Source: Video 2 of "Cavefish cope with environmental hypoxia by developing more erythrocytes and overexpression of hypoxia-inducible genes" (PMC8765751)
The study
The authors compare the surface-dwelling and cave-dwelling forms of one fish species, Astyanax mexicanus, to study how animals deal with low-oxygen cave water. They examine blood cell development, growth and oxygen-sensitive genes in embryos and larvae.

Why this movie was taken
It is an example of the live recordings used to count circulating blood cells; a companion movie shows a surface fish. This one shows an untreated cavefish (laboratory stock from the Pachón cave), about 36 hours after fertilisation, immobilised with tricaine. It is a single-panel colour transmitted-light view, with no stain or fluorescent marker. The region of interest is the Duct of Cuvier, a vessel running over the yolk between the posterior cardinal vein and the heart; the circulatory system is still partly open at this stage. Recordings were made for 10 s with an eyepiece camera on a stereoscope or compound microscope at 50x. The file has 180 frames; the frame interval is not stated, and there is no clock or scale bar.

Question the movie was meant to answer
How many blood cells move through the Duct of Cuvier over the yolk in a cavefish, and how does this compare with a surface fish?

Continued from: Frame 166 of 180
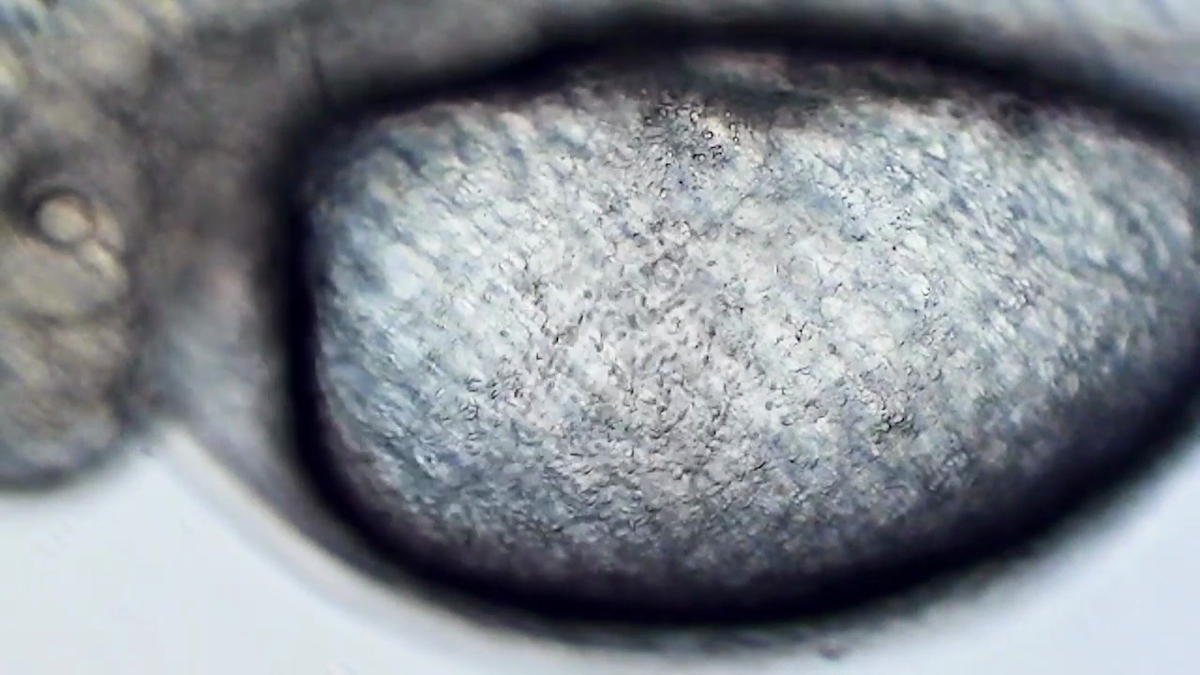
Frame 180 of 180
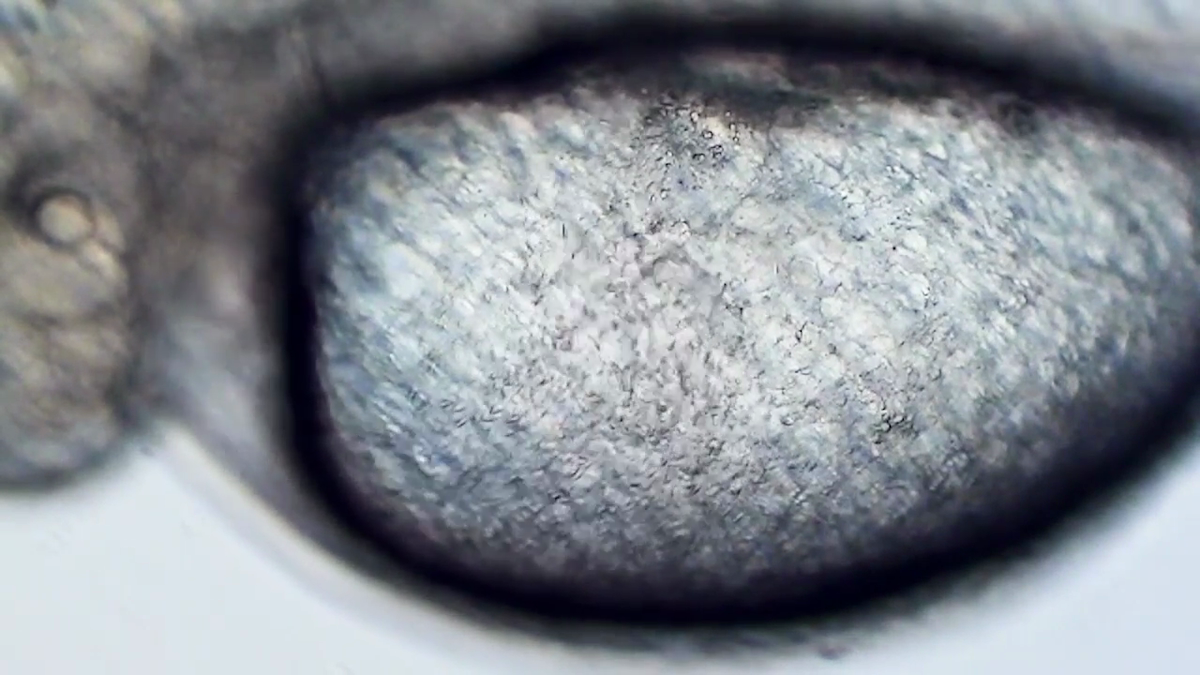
The heart completes about one more beat while blood keeps returning across the yolk, so the recording ends with the circulation in the state it began in. The tint between head and yolk is strong at first, fades while the yolk's upper front face bulges slightly, then returns as the face settles back. This repeat fits a chamber emptying and refilling against soft yolk, though its identity remains unresolved.

The stream over the mid-yolk and lower front keeps its breadth, crowding and speed as its cells are replaced, and the quiet upper front yolk still lacks obvious traffic. Inflow and pumping therefore probably stay balanced to the end. Single cells can be followed along stretches of the duct but not around the body, so the time for a full circuit stays unknown.

The movie shows a well-populated, steady venous return in one untreated cavefish. Whether that reflects more primitive erythrocytes than in surface fish requires matched counts across many embryos, allowing for heart rate, flow and the breadth of the channel.

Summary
The heart draws blood from the trunk across the yolk through a broad, still partly open Duct of Cuvier. Blood cells, probably primitive erythrocytes, enter in a narrow stream at the trunk, run down the mid-yolk, fan out to about twice the width, and turn forward along the lower yolk toward the heart. They step by roughly half to one cell length per frame while the yolk texture holds still. They move fastest near the entry, slow by about half as the channel widens, and are slowest near its margins. Between head and yolk, tissue shade cycles about 14 times, once every 12 to 13 frames, from start to finish. That is a little under 90 beats per minute if the file spans 10 s, but about 145 if it plays at 30 frames per second. The stream itself hardly pulses: its speed varies by only about 4% with the beat. Longer steps recurring about every 11 frames come from missing frames, not the heart. Route, width, speed and crowding stay similar throughout, so inflow and pumping are probably balanced, with no stasis or slowing.

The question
The movie answers the question in part. This untreated cavefish carries about 340 moving cell marks in the visible duct at a time (250 to 460, depending on how faint a mark is accepted). Roughly 40 to 47 cross the mid-yolk per heartbeat, or about 600 over the recording. These are estimates, because cells overlap and some lie out of focus. The same measurement on the companion movie of one surface fish gives about 250 marks at a time (175 to 360) and roughly 25 to 30 crossings per beat. The cavefish therefore has about 1.3 to 1.4 times as many visible cells. Their number per area of duct is similar, so much of the excess comes from the larger area of the stream. With one embryo of each form, and no scale bar to confirm equal magnification, this suggests a difference but does not establish it. It needs matched counts from several embryos, with cell density, channel width and flow rate separated. In adults, erythrocyte number per unit of blood is comparable between the forms and cavefish cells are larger (PMC8904627), so an embryonic difference would not simply match the adult one.

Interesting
First, the stream keeps stable front and rear margins beside quiet yolk, although the circulation is partly open. Endothelium, or the shape of the space between yolk and skin, could confine it. In zebrafish, circulating erythrocytes supply VegfC that promotes the enclosing of this vein's lumen (cited in PMC4967926), so the cells counted here might help build their own channel. I am fairly sure of the margins and unsure of their cause. An endothelial reporter combined with tracer injection would test this.

Second, the yolk's upper front face bulges slightly when the tint beside it weakens and settles back when it strengthens, yet the venous stream is almost steady. A filling chamber may press on soft yolk, but any influence on flow in the duct is small. The pairing recurs at every beat; the mechanism is a guess. High-speed imaging of the labelled heart wall would identify the chamber.

Third, a dark cluster low on the rear yolk, and small round bodies where the stream begins near the trunk, stay put. They could be arrested erythrocytes, early macrophages (which arise on the yolk in zebrafish), pigment cells or yolk droplets. I am confident only that they are stationary. Haemoglobin staining and macrophage markers would distinguish these.

